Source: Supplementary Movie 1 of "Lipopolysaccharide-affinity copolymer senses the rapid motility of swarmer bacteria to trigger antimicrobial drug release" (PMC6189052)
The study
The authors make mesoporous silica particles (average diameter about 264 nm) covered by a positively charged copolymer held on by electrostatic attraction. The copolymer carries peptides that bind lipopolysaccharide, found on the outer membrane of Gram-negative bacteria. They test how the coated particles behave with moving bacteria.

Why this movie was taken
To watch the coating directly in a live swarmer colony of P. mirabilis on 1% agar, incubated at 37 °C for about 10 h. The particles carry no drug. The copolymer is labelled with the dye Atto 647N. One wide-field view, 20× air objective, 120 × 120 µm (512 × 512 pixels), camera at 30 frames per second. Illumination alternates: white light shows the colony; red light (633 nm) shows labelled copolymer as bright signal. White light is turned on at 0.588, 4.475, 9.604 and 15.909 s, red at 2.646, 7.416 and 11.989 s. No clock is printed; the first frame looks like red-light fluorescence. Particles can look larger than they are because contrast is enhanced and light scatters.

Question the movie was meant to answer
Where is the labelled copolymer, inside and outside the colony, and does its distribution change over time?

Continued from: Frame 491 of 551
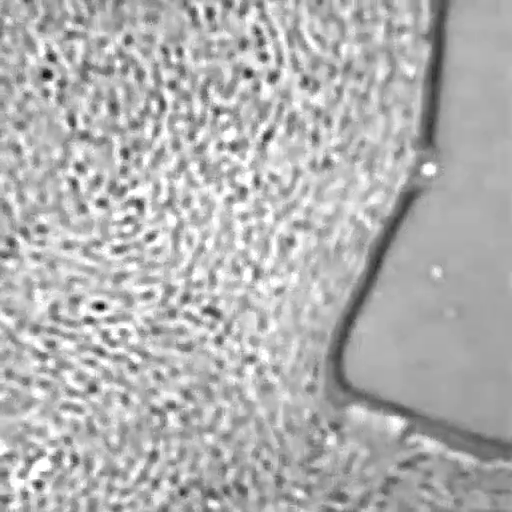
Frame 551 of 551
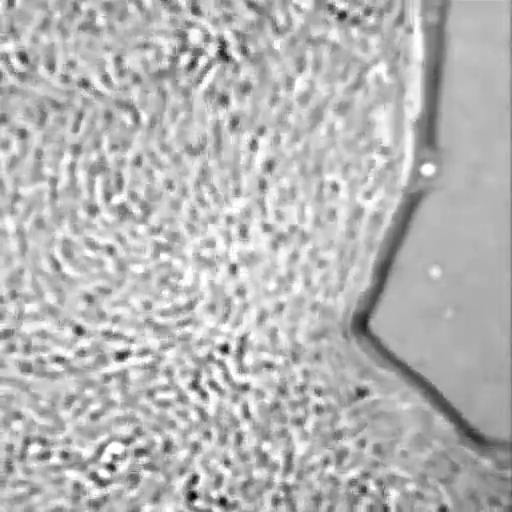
The swarm fills the remaining inward bend while its edge stays held on both sides. After a slow first half second or so, the film advances about 12 µm there, and the curved margin straightens between a new sharp kink on the slanted wall and a nearly still point on the lower edge. Capillary tension probably drives this, with cells moving in behind; over the same time the cells deeper in speed up from about 8 to 13 µm/s. The kink stays almost fixed once formed, perhaps pinned locally.

The compact deposit still sits in its open gap, and the agar clusters remain unreached. The lower margin's bright lining disappears as the film spreads, while a similar lining widens along the upper margin, again favouring film optics over copolymer.

Deeper in, the aggregate from the interior travels about 16 µm toward the margin at a steady 8 µm/s. It stays recognisable throughout as a bright, ring-like body, so it is a cohesive aggregate moving as one unit, and internal transport continues. Over the movie, the swarm clearly overran and redistributed copolymer, but the unlabelled silica leaves coat transfer to LPS inferred rather than seen.

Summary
Swarming *P. mirabilis* cells share a fluid film whose edge confines them, and their flow carries copolymer while the film spreads over deposits on agar. From 0 to 0.5 s, copolymer inside the colony streamed at up to about 14 µm/s while deposits outside stayed still. A clump at the margin fed a tail along the inner edge, clear by 2.6 s, about 50 µm long by 7.4 s and longer and narrower by 9.7 s; its saturated core shrank meanwhile. The film enclosed the clump and filled inward bends in bursts, with fluid leading cells in places. By 12.0 s the advancing film had carried the clump about 11 µm outward, and a copolymer raft from the interior had run up against the tail's head. Between 12.0 and 14.3 s a swirling stream swept up raft and clump together, the tail separated and deeper strands wound into a vortex. From about 15 s, an overrun deposit was pushed and drew out a trail. By 18.3 s the swarm had covered most of the former bay. Capillary tension probably helped drive this, as in models of swarm expansion (PMC6491038), but was not measured.

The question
The movie clearly answers where detectable copolymer lies and whether it moves. Outside the colony it forms stationary, mostly rounded deposits; inside, it occurs as moving clusters, diffuse bands and long strands (frames 1, 79, 223 and 361). Its distribution changes as flow stretches material and the film overruns deposits (frames 79–135, 223–293, 361–431 and 431–485). White-light frames 217 and 551 locate the cells and edge.

It only partly answers whether coat leaves particles for cells. The clump's core shrinks by about a third from frame 223 to 293 while the nearest agar deposit's does not, so material does leave it. In the paper's companion movie of *B. subtilis*, which has no LPS, the same copolymer stays in compact spots, without long strands or bands, even when a clump is carried along. That favours LPS binding, though agar and flow also differ. Against a simple charge argument, *P. mirabilis* LPS carries aminoarabinose, believed to contribute to its resistance to cationic polymyxins (PMC4244539). The silica is unlabelled, so sheared coated particles could look the same. Glare, saturation and changing illumination prevent measuring amounts.

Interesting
The film edge advances in bursts and develops sharp kinks, with breaks at some deposits (frames 361 and 551). Deposits may pin or alter local wetting. I am moderately sure of an interaction, less of pinning, since other stretches also stall and the first clump did not stop the film. Placing beads of defined wettability ahead of swarms and measuring film height would test this.

Copolymer strands fold without blurring, and the freed tail follows the raft without recoiling (frames 293 and 431). They could be cells bridged through LPS or entangled particles. I am fairly confident of cohesion, unsure of cause. Test with labelled membranes and silica, LPS-altered mutants and copolymer lacking the peptides.

Cells outrun the copolymer: they stream at typically 8 to 24 µm/s, often two to four times faster than copolymer spots seen moments earlier in the same places (frames 63 and 141). The raft keeps about 9 µm/s under both lamps, so this is probably not a timing effect. Cargo may drag on agar or ride in slower fluid. I am fairly confident of the lag, not its cause. Imaging cells and copolymer simultaneously, with depth, would test it.

Some agar deposits fluoresce strongly yet have almost no white-light body, while one hazy deposit is a compact body (frames 21, 297, 361 and 491). Copolymer may detach without cells, or sparse particles may scatter little. I am confident of the mismatch, not its cause. Dual-labelled particles on cell-free agar, checked by electron microscopy, would distinguish these.

